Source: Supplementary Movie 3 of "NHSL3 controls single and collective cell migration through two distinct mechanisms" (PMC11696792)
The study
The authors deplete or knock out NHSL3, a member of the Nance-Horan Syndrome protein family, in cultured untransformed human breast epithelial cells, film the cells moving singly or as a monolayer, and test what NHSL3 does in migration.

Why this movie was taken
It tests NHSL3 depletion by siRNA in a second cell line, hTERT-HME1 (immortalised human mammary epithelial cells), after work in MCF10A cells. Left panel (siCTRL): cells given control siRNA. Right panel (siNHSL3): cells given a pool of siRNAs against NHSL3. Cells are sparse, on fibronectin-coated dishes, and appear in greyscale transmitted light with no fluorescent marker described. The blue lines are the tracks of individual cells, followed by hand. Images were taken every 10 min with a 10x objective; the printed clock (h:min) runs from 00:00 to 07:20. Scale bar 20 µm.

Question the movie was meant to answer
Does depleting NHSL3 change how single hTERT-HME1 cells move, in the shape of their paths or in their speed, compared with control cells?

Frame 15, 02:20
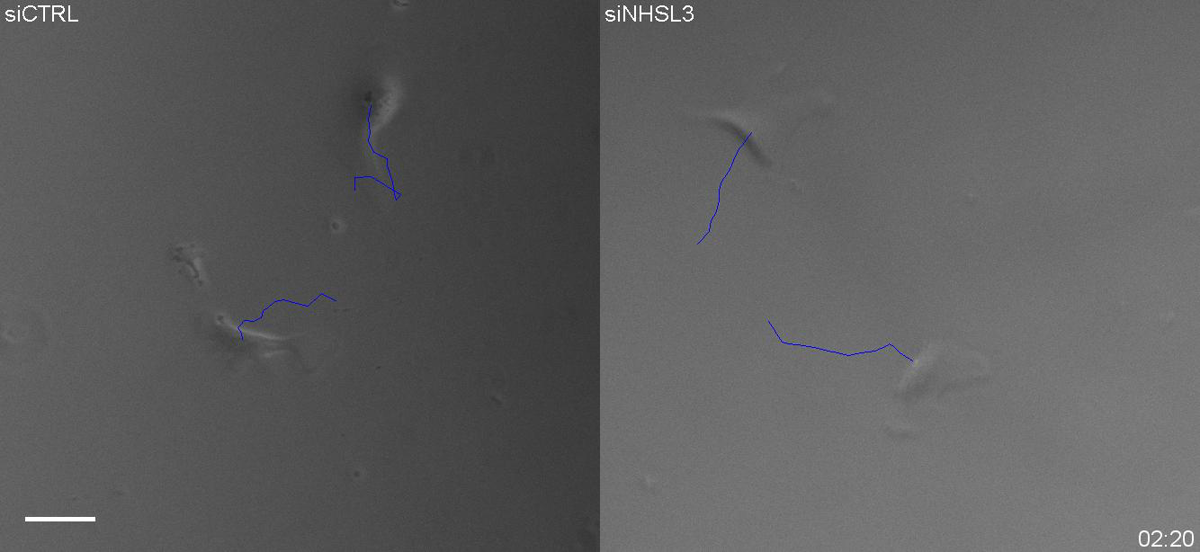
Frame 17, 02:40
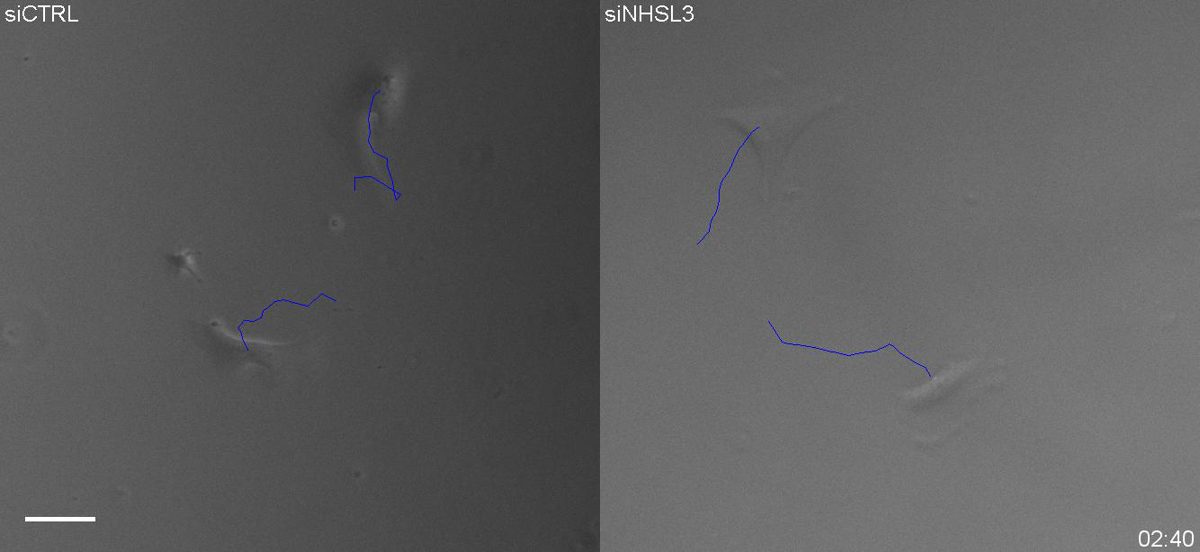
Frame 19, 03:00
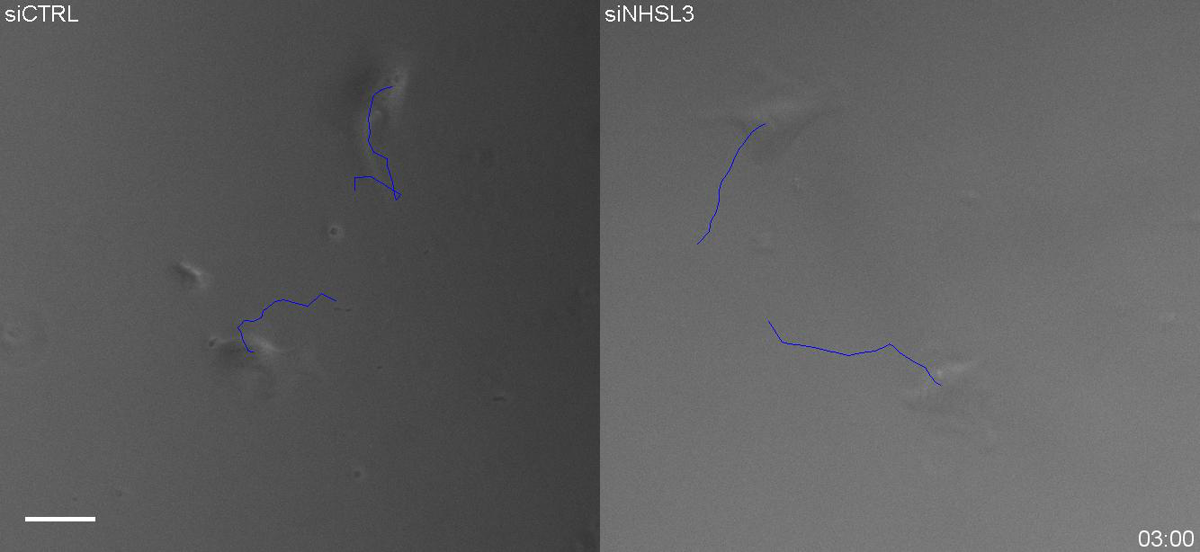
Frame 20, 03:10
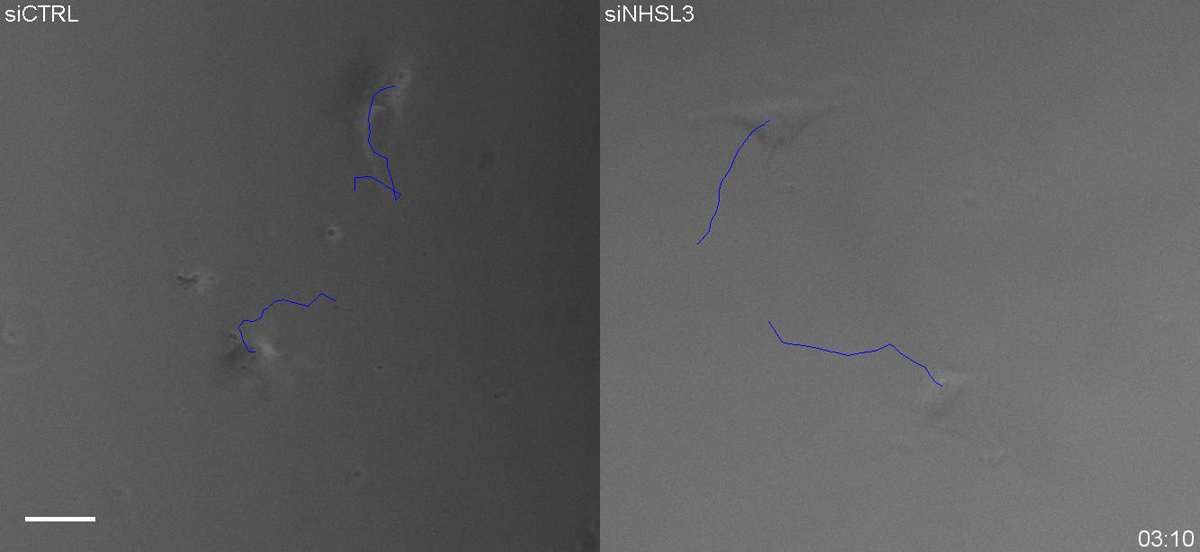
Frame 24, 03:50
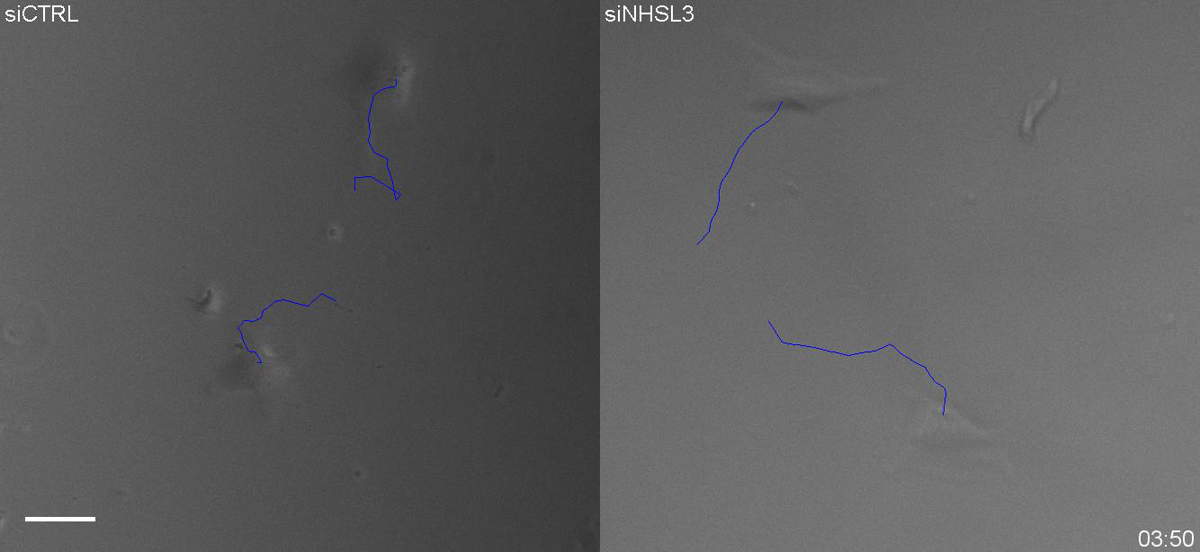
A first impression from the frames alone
A piece shed by a crawling control cell stays active for about two hours and migrates back toward the body. Frames: the long crescent divides around frames 13-15, leaving a piece roughly 10-12 µm across. It changes in turn from elongated to fan-like, spiky, spindle-shaped and a small crescent, and ends clearly nearer the body than it began. Between frames 22 and 26 the drift is gradual. Knowledge: in some cell types, nucleus-free fragments can polarise and crawl. Inference: this may be a spontaneous cytoplast with its own actin-myosin polarity, arising without drugs or wounding. Its approach toward the parent is not explained by the background. A hidden tether, chance drift or shared guidance by material left on the fibronectin remain possible.

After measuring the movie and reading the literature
Shed cell piece trails its parent, then vanishes
In one event, a control breast epithelial cell left a piece of itself behind as it pulled in an arm; the piece kept changing shape for two hours, moved about 14 micrometres in the parent's direction and then vanished beside it, but whether it crawled, was pulled by a hidden thread, or rejoined the cell cannot be told.

What cannot be settled comes first. Whether this piece crawled freely, lacked a nucleus or rejoined its parent was not testable at 10x, every 10 minutes, without labels. The one tether test possible here speaks against a free piece in 9 of 13 frames, though optical halo was not excluded. This is one event.

Migrating cells often leave bits of tail behind. Here a control hTERT-HME1 cell, stretched into a long crescent, loses one arm between frames 13 and 14. The piece is very probably the cell's own material: it lies over the tip of the previous outline, and a 445 µm2 crescent becomes a 298 µm2 body plus a 105 µm2 piece. A fixed mark shows no stage drift.

For two hours the piece changes from fan to spiky to spindle to small crescent. Its first three steps point away or sideways while the body withdraws, and centre distance rises from 25 to 31 µm. The next nine steps all have a positive cosine to the body, giving a net 14 µm. The claim that it ends clearly nearer than it began fails: the final centre distance is 24 µm, and one gap measure ends slightly larger than it started.

The first reader missed the ending. In frame 26 a thin line runs from the piece toward the body; ten minutes later the piece is gone and the body has a process on that side. Parent area rises from 432 to 509 µm2, compatible with uptake, but it was already rising and then falls to 460. Detachment and loss from view is nearly as likely.

The same cell's other tail fibre is plain in frames 10-11, and nothing like it is visible in frames 18-24. Slow, shape-changing movement suggests some internal activity. Its aim at the parent needs no attraction, since a tether or the cell's own footprint would give the same direction.

No repeat was found in 5 of 5 MCF10A movies opened, mostly viewed at intervals. A look-alike in Movie 7 is most likely settled debris.

The paper neither mentions nor plots such pieces; both figures of this experiment were opened (also 4, 6, 28, 29). The nearest opened paper describes crawling keratocyte fragments made with a drug, and enucleated cells are known to migrate. What is left is a new setting for a known kind of behaviour, worth filming with membrane, nuclear and actin markers.

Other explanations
(1) Hidden tether reeling the piece in (about 0.5 as main cause of the drift). For: linking ridge in frame 14 (2.7 vs flanks 0.9 and 0.5), thin line in frame 26, gap signal above empty background in 9 of 13 frames, movement aimed at the parent. Against: no visible line in frames 18-24, although the same cell's other tail fibre is plain in frames 10-11 (frame 11 score 6.2 vs null 95% 1.4); slow, shape-changing motion is unlike passive recoil. (2) Free crawling, perhaps guided by the cell's footprint (about 0.25). For: part of the path crosses the area the cell covered in frame 13. Against: a check, and no marker. (3) Settled debris (about 0.08). For: floaters, mostly 25-107 µm2, cross the panel, several near this spot in frames 6-10; the Movie 7 piece also changes look while settled. Against: frame 13-14 overlay and area balance, nine successive steps toward the parent. (4) Second small nucleated cell (about 0.03): no rounding seen, about 100 µm2; not excluded by a label. (5) Chance heading: one track with correlated steps cannot exclude it. (6) Fate, washed away rather than rejoined (about 0.45): the frame 27 floater at (326,403) fits a path already under way in frames 25-26 and is probably not the piece, but floaters can move about 200 px per interval and leave view.

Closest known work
Nearest opened: PMC5206284, a modelling paper that describes keratocyte lamellipodial fragments, without cell body, that stay round or crawl as crescents. Same: fragments without a cell body can polarise and move. Differs: fish keratocytes, fragments made with staurosporine, no parent or rejoining in the passages read. PMC7500557 (opened): enucleated fibroblasts and fibrosarcoma cells; cites work that the nucleus is dispensable for polarity and 1D/2D migration. Differs: enucleation by procedure. PMC12341899 (not opened, listing only): locomotion of enucleated cells. PMC11473597 (not opened, listing only): migrasomes on retraction fibres. Left as new: only the setting, a piece shed without drugs by a mammary epithelial cell that trails and then vanishes beside its parent (1 event). Ten searches of openly licensed titles and abstracts found no such report, which is weak evidence of absence.

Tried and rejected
Stage drift: rejected, fixed mark at 0 px. Debris as origin: disfavoured by overlay and area balance. Tether test, three versions, conflicting: flank controls found a clear ridge only in frame 14; an empty-background null flagged frames 14-15, 17 marginally (p=0.047) and 20-26, but its band could overlap the bright piece or body; a gap-only version flagged 9 of 13 frames and may include halo. Unresolved. The Movie 7 piece first looked like a second case; the zoom shows no link to the cell when it appears, so it was rejected. One script failed on an empty scale-bar mask.

